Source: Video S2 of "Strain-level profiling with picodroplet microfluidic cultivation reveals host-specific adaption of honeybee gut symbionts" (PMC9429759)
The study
The authors pool and homogenise the guts of 30 adult honeybees (Apis mellifera), dilute the bacteria in BHI or MRS broth and enclose them in water-in-oil droplets, then incubate the droplets and sequence the whole bacterial community.

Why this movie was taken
It is part of checking the droplets after cultivation. Droplets were made about 30 µm wide (about 14 pL), at a cell density chosen for an average of 0.3 cells per droplet, so that few would start with more than one cell. They were incubated in Teflon tubing for 120 h at 35 °C in 5% CO2, then put in a counting chamber and viewed on an inverted microscope. The frames look like transmitted light with no fluorescent marker; the packed polygonal compartments are the droplets, separated by oil. Single panel; the first and last frames show different fields. The medium, the frame interval and whether playback is real time are not stated. Scale bar 30 µm.

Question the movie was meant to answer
What do the droplets and their contents look like after cultivation, and how do they compare from droplet to droplet and over time?

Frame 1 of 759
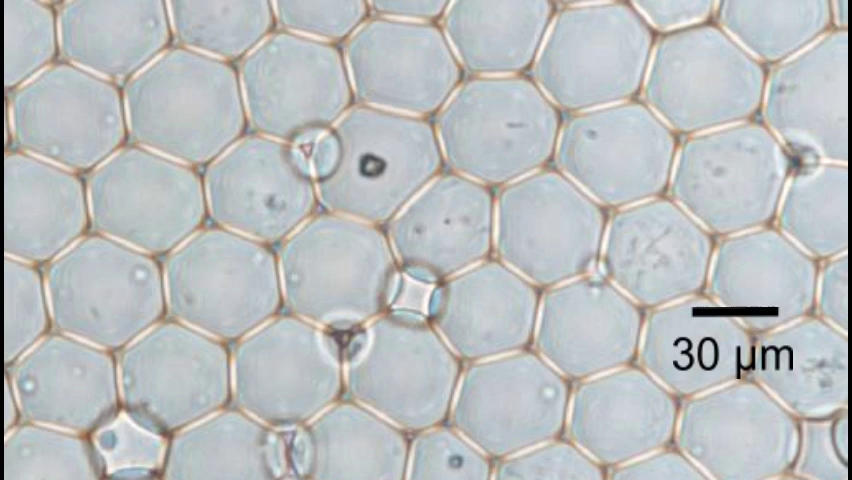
Each aqueous droplet is a tiny closed culture, in which a bacterium from pooled honeybee guts can divide using only its own share of broth. The oil films between droplets hold cells apart, so slow growers need not compete with fast ones as they would in a shared flask. Nutrients and wastes are confined too, so each lineage should stop when its droplet is exhausted or fouled. At 0.3 cells per droplet, random loading predicts about 74% empty, 22% with one founder and 4% with more. The movie asks what those founders became.

After 120 h, most droplets look clear, as expected if they received no cell, although a founder that failed to divide could be missed. A minority hold many small bodies: one carries a loose mesh of thin rods or chains, its neighbour scattered short particles, and others only a few specks. Independent loading would almost never put that many cells in one droplet, so these are probably clonal microcolonies, and their different forms suggest different bacteria. The single compact dark body in another droplet could be a tight aggregate or gut debris. The droplets remain separate, pressed into polygons about 40 µm across, probably flattened by the chamber. One frame cannot show motility or division.

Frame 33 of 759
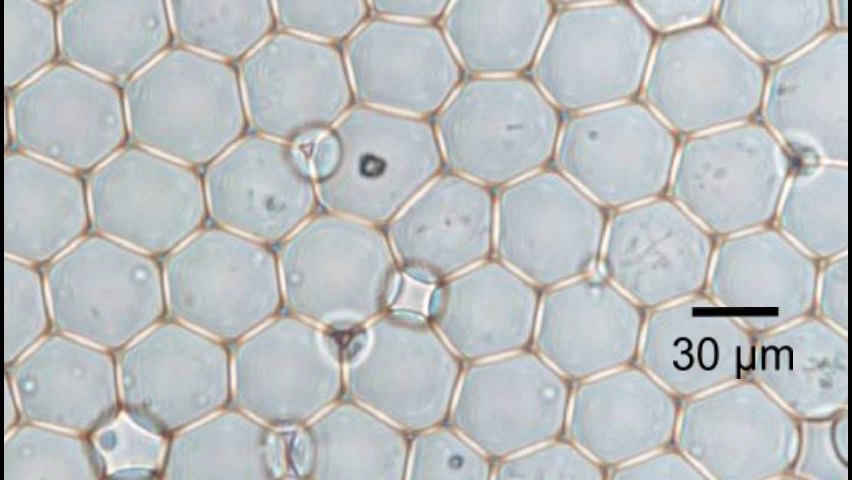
The bacteria stay confined and nearly still over this short interval, with no sign of swimming. The clearest change is in the droplet below the dark particle, where the body nearest that particle goes from a round spot to a short slanted rod without leaving its place. A rod first seen nearly end-on and then tipping into the focal plane would look like this. In the droplet with the loose mesh, the rods or chains shift and tilt slightly but keep the same overall arrangement, and the short particles next door move by only about a micrometre or two. Thermal jostling probably explains all of this, since flagellated swimmers would be expected to cross a droplet of this size within seconds. Several honeybee lactobacilli are described as non-motile rods (PMC4156108), although stillness cannot identify these cells or show whether they are alive.

The compact dark body does not move, which fits a heavy or attached aggregate or debris. No droplets merge, no cells cross the oil, and no division is visible.

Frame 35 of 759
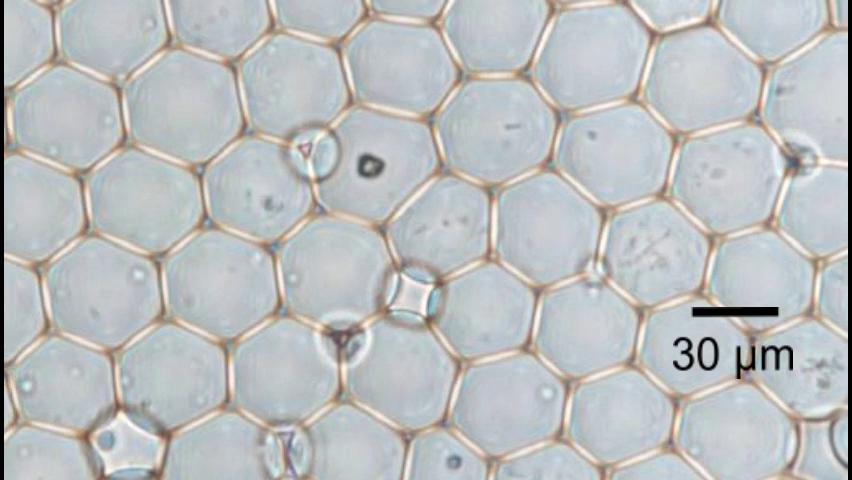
The bacteria did not visibly change over these two frames. The whole droplet array slides by less than a micrometre, and the contents ride along with their droplets, so this is drift of the sample or stage rather than cell movement. Relative to their own oil walls, the mesh of rods or chains, the short particles beside it and the small cluster next to the dark-body droplet all keep their places. One faint body in the droplet below and beside the dark one looks a little more rod-like now, perhaps a cell tilting into the focal plane, but the difference is close to frame-to-frame flicker. This adds no sign of swimming, though the interval is too short to exclude slow motility or to expect division.

The compact body has an angular dark rim and a bright centre, which suggests one refractile particle, such as a crystal or gut debris, more than a bacterial aggregate.

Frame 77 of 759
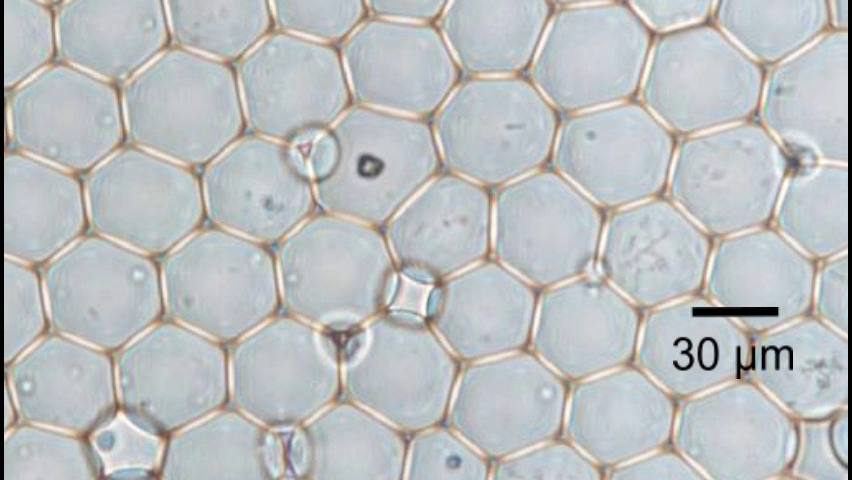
The bacteria remain confined, with no swimming, division or visible increase in number, but they are not fixed. In the droplet below the dark particle, the small rod steepens by roughly 30° while its centre stays within about a micrometre, as a freely suspended rod turning by thermal motion would. The lone rod in the droplet beyond the dark body slides by less than a micrometre and keeps its direction. It may be a founder that never divided, or one in-focus cell of a sparse population. Larger rods turn more slowly by diffusion, so its steadiness need not mean attachment, especially with the frame interval unknown.

In the mesh droplet, one thin line roughly 15 µm long keeps its slant while the small bodies around it shift by about a micrometre. Its persistence suggests a filament or cells still joined end to end after division, rather than separate cells lined up by chance. Chaining is common in some lactic acid bacteria, but these frames cannot identify the cells. The neighbouring droplets still differ in cell form and density.

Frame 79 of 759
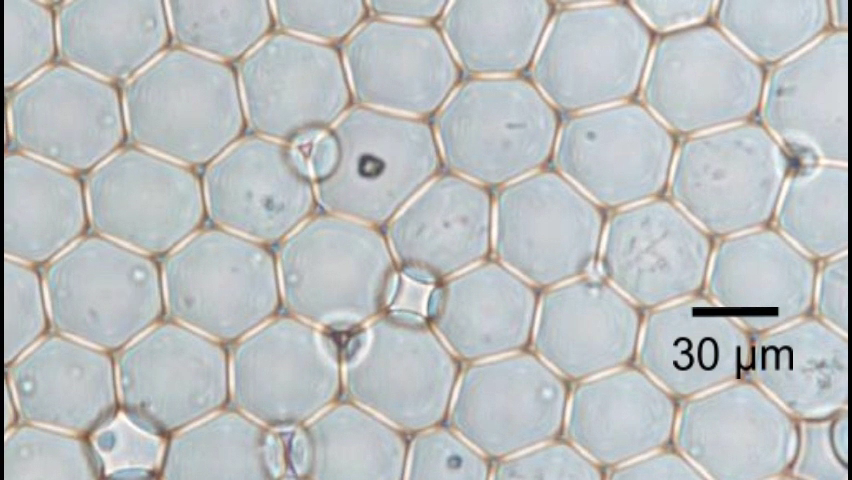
The bacteria did not visibly change over these two frames: none swims, divides or leaves its droplet. The lone rod in the droplet beside the dark particle keeps its position and angle, and the few specks in the droplet below hold their spacing to within flicker.

In the mesh droplet, the slanted line looks less continuous than before, more like a row of short bodies. Part of a chain may have tipped out of focus, or separate cells may have lined up briefly. The change is close to the noise of the image, so it is not evidence that a chain broke, but it makes my earlier reading of one joined filament less secure.

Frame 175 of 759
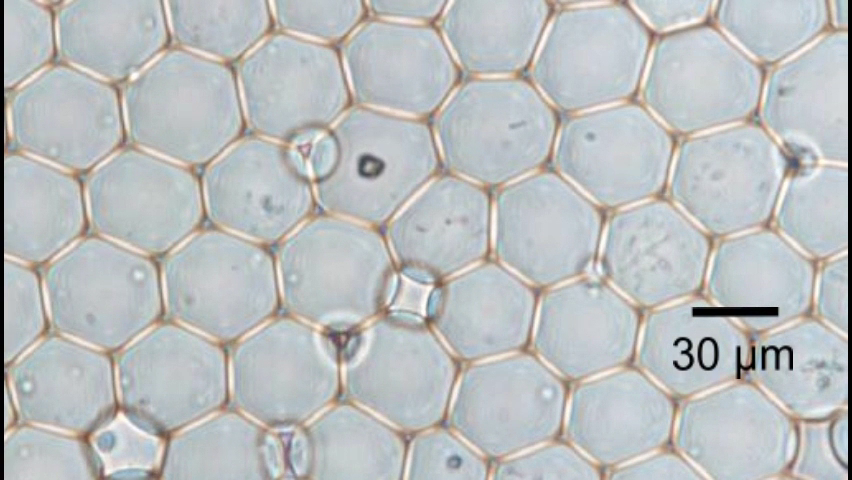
The bacteria are turning passively inside their droplets. The clearest case is the small rod in the droplet below the dark particle: it swings through level to the opposite slant, roughly 60° in all, while its centre stays within about a micrometre. The lone rod in the droplet beside the particle starts to turn later, tilting by roughly 15° in the second half of the interval and drifting about a micrometre. Free rods about 5 µm long should turn this much by thermal motion within several seconds in watery broth, so both are probably suspended rather than stuck to the droplet floor. Turning on the spot without travelling gives no sign of swimming, but it does not tell us whether the cells are alive.

In the mesh droplet, the slanted line keeps its direction through most of the interval and looks less continuous only toward the end. That persistence again favours joined cells, with part probably tipping out of focus, though a break cannot be excluded. No division is visible.

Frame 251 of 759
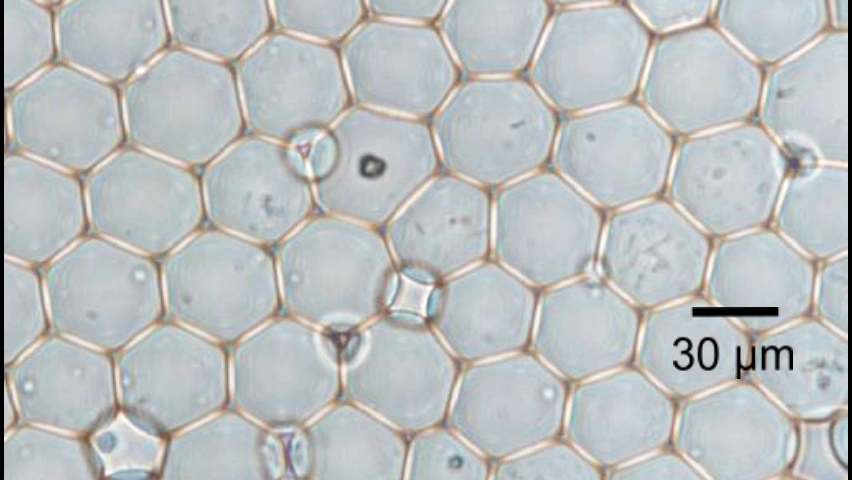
The bacteria keep rotating and bobbing in place, as expected of passive bodies in still broth, and none crosses its droplet. In the droplet below the dark particle, the small rod shortens and darkens, then reappears about 50° steeper and begins to swing back, while its centre stays within about a micrometre. The short, dark view suggests that it tipped toward the viewer, so it is turning in depth as well as in the plane. The lone rod next door tilts slightly further, continuing its earlier slow turn. Two cells turning without travelling supports thermal motion over swimming.

In the mesh droplet, thin segments re-form into slanted and briefly crossing lines, so the bodies seem loosely suspended rather than locked in a rigid mat. This fits short chains or rods shifting past each other, but focus changes could do the same. Its neighbour with short particles shows fewer distinct bodies now, probably because some moved out of focus; loss by lysis is not shown. No division is visible. The angular dark particle lags behind the walls of its droplet by about 0.75 µm, so it does not seem to be carried freely by the broth.

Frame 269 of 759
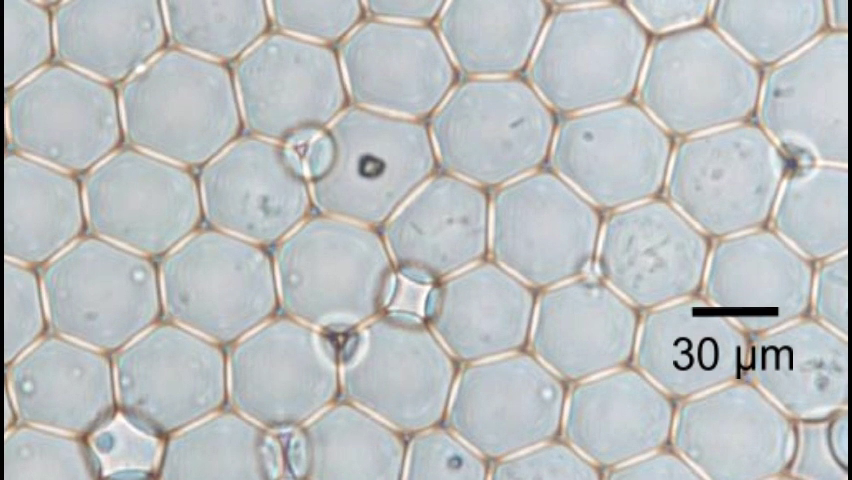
The bacteria go on turning slowly: none swims, divides or crosses an oil film. The lone rod beside the dark-particle droplet tilts by a further 10° or so while its centre stays within a micrometre, and the small rod in the droplet below eases back by a few degrees. This is the same passive rotation as before, so nothing suggests that nearby walls or attachment have stopped the cells.

The whole droplet array slides by up to about a micrometre, and the cells ride along with their own droplets. The dark particle follows only part of the way, and its droplet's walls slip about 0.6 µm past it. Part of the slide is therefore probably the stage moving, and part is droplets creeping over the chamber surface, on which the particle may be resting.

The paired specks near the small rod look fainter but stay the same distance apart, a change no larger than a slight focus shift. In the mesh droplet, the thin lines again look broken into short pieces without the bodies spreading out, as loose chains or rods tilting through focus would do.

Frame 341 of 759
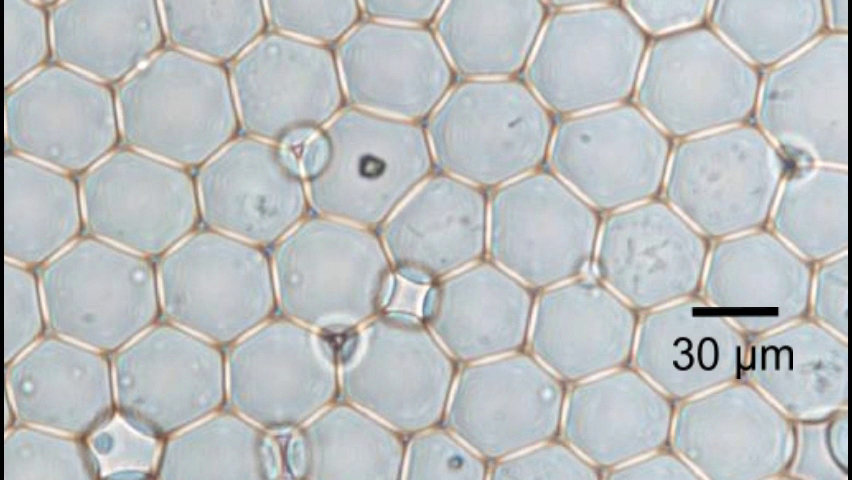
The bacteria are still only turning and bobbing in place, which fits passive suspension, with no swimming, division or crossing of an oil film. The lone rod steepens to roughly 40° from the level at which it began the movie, then starts to ease back. In the droplet below the dark particle, the small rod becomes a thinner, clearer slanted line and turns back by about 10°, probably levelling out within the focal plane rather than lengthening. In the mesh droplet, short segments keep reshuffling into brief lines within the same loose patch.

The packing is shearing as it creeps: the droplets around the dark particle slide about 1.3 µm, and those farther down the packing about half as far. The small cluster beside the dark-particle droplet travels with its walls, and the lone rod stays within about 0.7 µm of its place in its droplet. The dark particle does not follow, so its droplet's walls have now slid about 3 µm past it since the start. That makes it likely that the particle has settled against the chamber surface, while the cells are carried by their droplets.

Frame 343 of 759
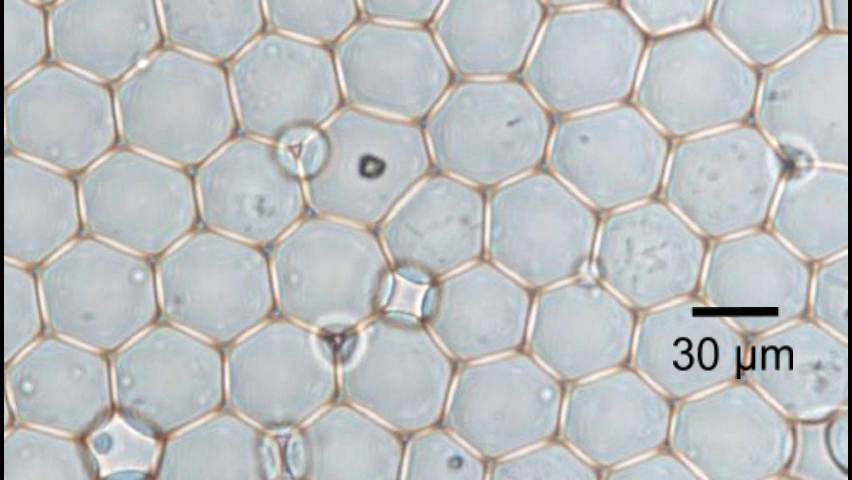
The bacteria turn and ride with their droplets, but none swims, divides or crosses an oil film. The lone rod swings back by roughly 10°, reversing its earlier slow tilt, while its centre keeps its place in its droplet; a turn that wanders one way and then the other is what thermal motion gives. The slanted small rod in the droplet below the particle holds its direction. The file renews its picture only about every 16 frames here, so this step covers more recording than two frames suggest.

The droplets around the dark particle slide together by roughly half a micrometre, and those lower in the packing by about 0.3 µm. The dark particle again stays put while its droplet's walls move past it, the same way as before, which strengthens the idea that it rests on or sticks to the chamber surface. The lone rod moves with its droplet, so it is probably suspended, and the particle's steadiness says little about whether the cells are attached.

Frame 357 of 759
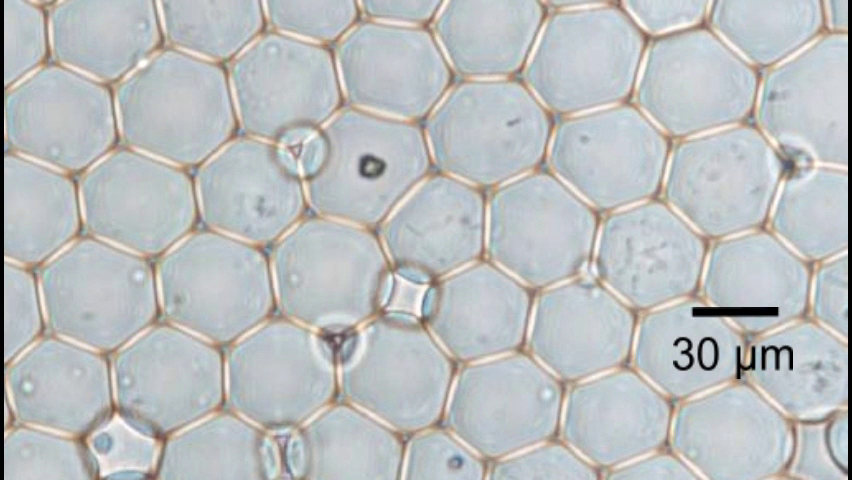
The system gives no new information here: the file repeats essentially one picture through this interval, so stillness of the cells or droplets cannot be read as a pause. No swimming, division or crossing of an oil film can be tested, and the unchanged distance between the dark particle and its walls says nothing about whether the particle rests on the chamber surface.

The held picture does show the state reached. The lone rod lies at a shallower slant than its steepest, the small rod in the droplet below keeps its slant, and the mesh droplet still holds a loose patch of short segments. A faint line runs from the small rod toward the specks across the droplet, as it also did in the pictures just before. It could be a bent chain lying mostly out of focus, or separate cells lined up by chance.

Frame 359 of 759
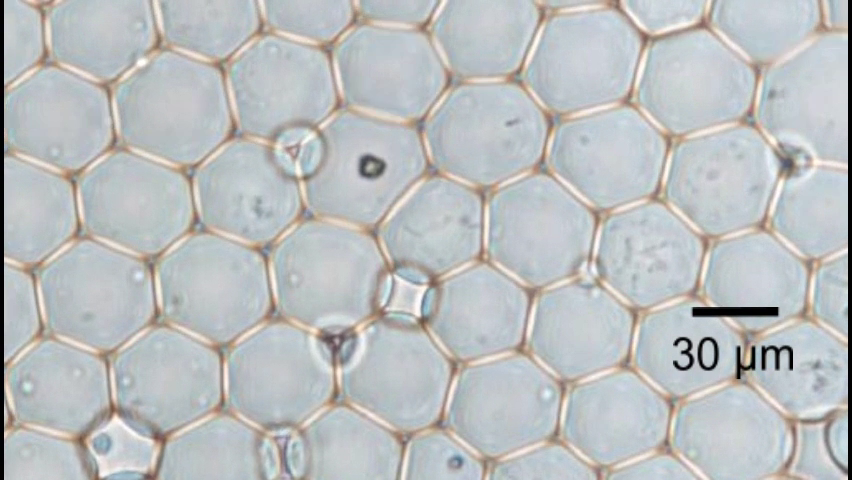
The bacteria are carried with their droplets and show no swimming, division or crossing of an oil film. The creep did not stop and restart: the picture was simply held before this step, and its renewal shows the droplets around the dark particle roughly 0.8 µm farther along, with those lower in the packing moving only about 0.1–0.2 µm. The sheet is therefore still shearing slightly.

The small cluster in the neighbouring droplet travels with its walls and keeps its arrangement, as expected if its cells are suspended in the broth or held at the droplet's own surface. The dark particle stays put, and its droplet's walls have now slid about 4.5 µm past it in all, which makes it likely that the particle is resting on or stuck to the chamber surface, though a single particle cannot settle this. The lone rod also moves with its droplet and eases back by a few degrees more. The small slanted rod in the droplet below looks much as before.

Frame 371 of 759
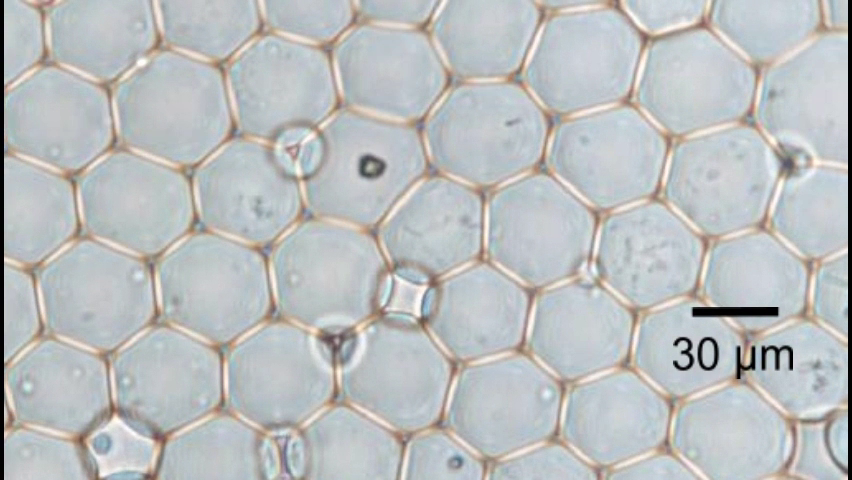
The bacteria cannot be followed over this interval, because the file again repeats essentially one picture. The stillness of the droplets, the lone rod and the mesh is therefore not evidence of a stop, and no swimming, division or escape could have been seen.

In the held picture, faint, bead-like marks still lie between the small slanted rod and the specks across its droplet. They also appear in earlier pictures that were recorded separately, which makes pure flicker less likely. They could be a short chain lying mostly out of focus, or separate cells lined up by chance, and the image cannot separate the two. The dark particle remains displaced from its original place in its droplet by about 4.5 µm, after the walls slid past it.

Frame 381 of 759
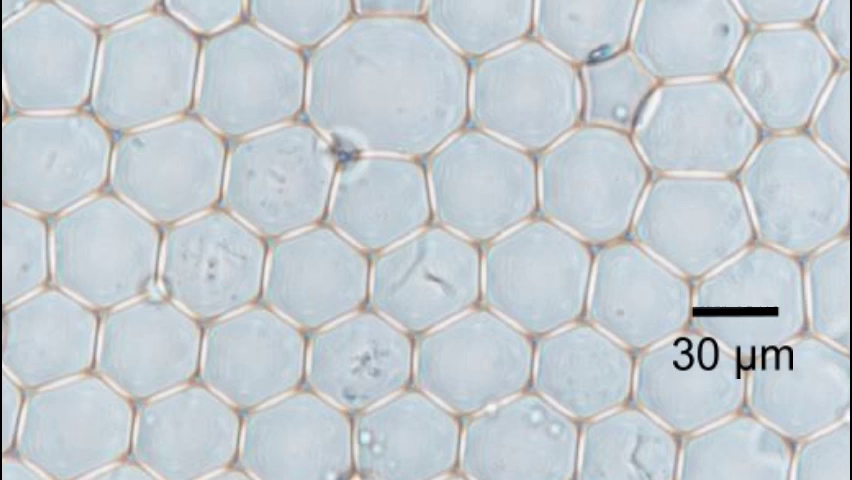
The recording is cut here: a few blank frames separate two clips, and the second shows a field about 155 µm farther along the same sheet of droplets after an unknown time. The change therefore shows more cultures rather than growth. The mesh droplet and its short-particle neighbour keep their places in the packing, and both still hold their bacteria. The mesh bodies now look like separate dark specks and the neighbour's cells more rod-like, through focus, stirring or the unrecorded time.

The newly exposed cultures widen the range of growth forms. One droplet holds two long bodies, a darker one about 13 µm long and a fainter, curved one of about 22 µm, and another droplet holds a wavy thread. Known honeybee lactobacilli are rods of up to about 9 µm (PMC4156108), so these could be filamentous cells or chains whose daughters stayed joined. A third droplet holds a loose clump, suggesting cells that adhere to each other, while several others look faintly granular, perhaps with tiny cells.

The large droplet, only partly visible before, has about twice its neighbours' area. It probably formed by an earlier merger, which could mix founders. The dark particle has left view, so its attachment stays unsettled.

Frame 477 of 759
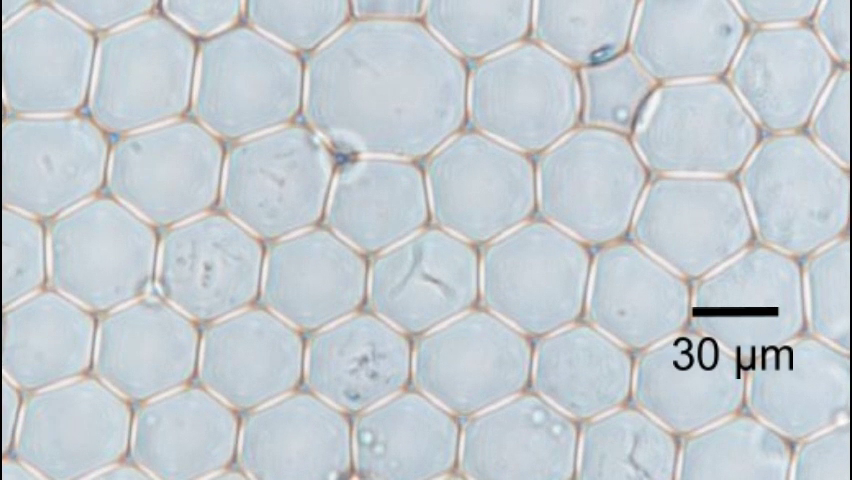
The bacteria are still turning and flexing passively: none swims across its droplet or crosses an oil film, and no division is visible. The clearest change is in the droplet with the two long bodies. The fainter, curved one shifts so that its middle comes nearer the end of the darker body, and the space between them narrows from about 3.5 to 2.5 µm. The pair now suggests a Y, but they do not touch, so this is not a branched cell joined at that point. Flexible filaments or chains drifting toward each other, or tilting through focus, would explain it.

In the mesh droplet, a slanted row about 11 µm long sharpens early and then persists, while the dark specks beside it shift by only about a micrometre. That lends some support to joined cells, as I first suspected. The clump also stays together while its pieces reshuffle slightly, consistent with loose adhesion. Growth form still differs between droplets, and the large droplet does not merge further.

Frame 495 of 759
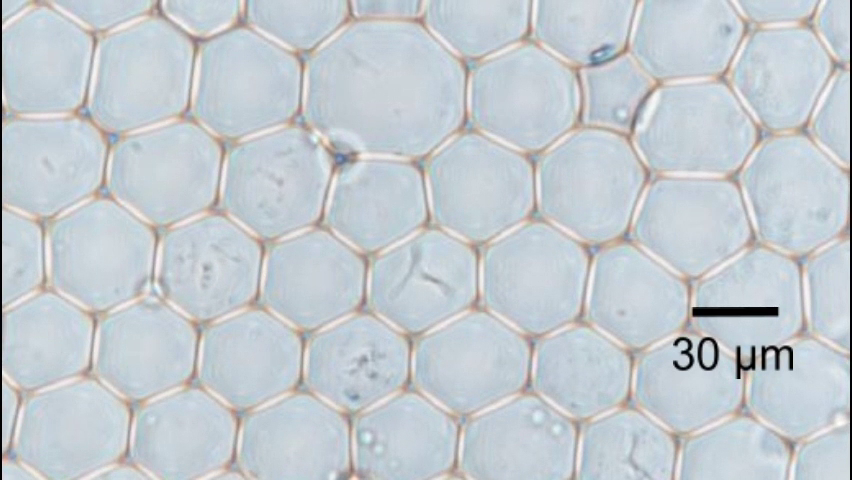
The bacteria barely changed over this interval: none swims, divides or crosses an oil film. The droplet walls hold almost still, moving by about 0.3 µm at most. In the droplet with the long, curved bodies, the clear gap of about 2.5 µm between the middle of the bent one and the end of the darker one is unchanged. A gap this wide fits two separate flexible filaments or chains lying near each other, and a branched cell does not, unless a link lies out of focus.

In the mesh droplet, the slanted row and the dark specks beside it keep their arrangement, which slightly favours joined cells again. Its neighbour's few rods only shift or tilt slightly, as thermal motion would allow. The clump also holds together, consistent with loose adhesion, although a span this short is a weak test of it.

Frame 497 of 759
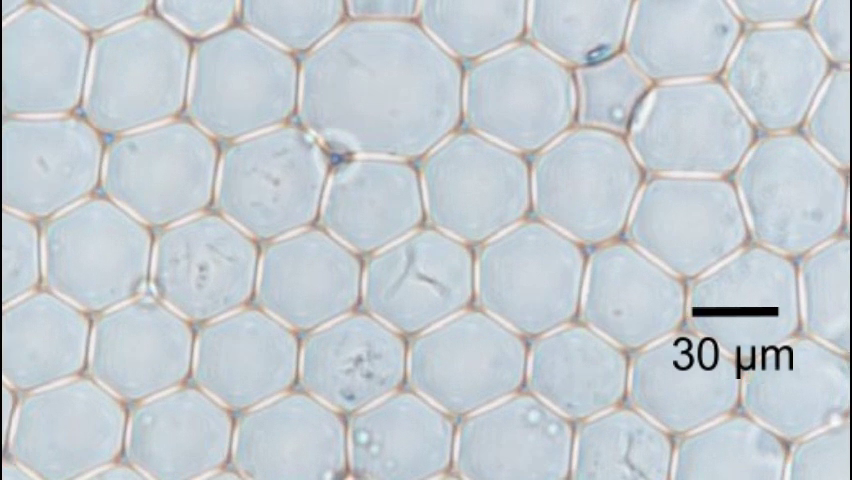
The bacteria did not visibly change over these two frames: none swims, divides or crosses an oil film. The whole field shifts by about 1.5 µm, equally everywhere, so this is the stage or chamber moving and not the droplets creeping past each other.

The cells travel with their own droplets, and so does everything else in view. Unlike the earlier uneven creep, a shift of the whole chamber cannot separate suspended cells from cells resting on a surface. The bent body and the darker one keep their gap of about 2.5 µm, which still favours two separate filaments or chains over one branched cell. Because the broth moves with its droplet, such a slide hardly pulls on the cells, so the clump's holding together says little about how strongly they adhere.

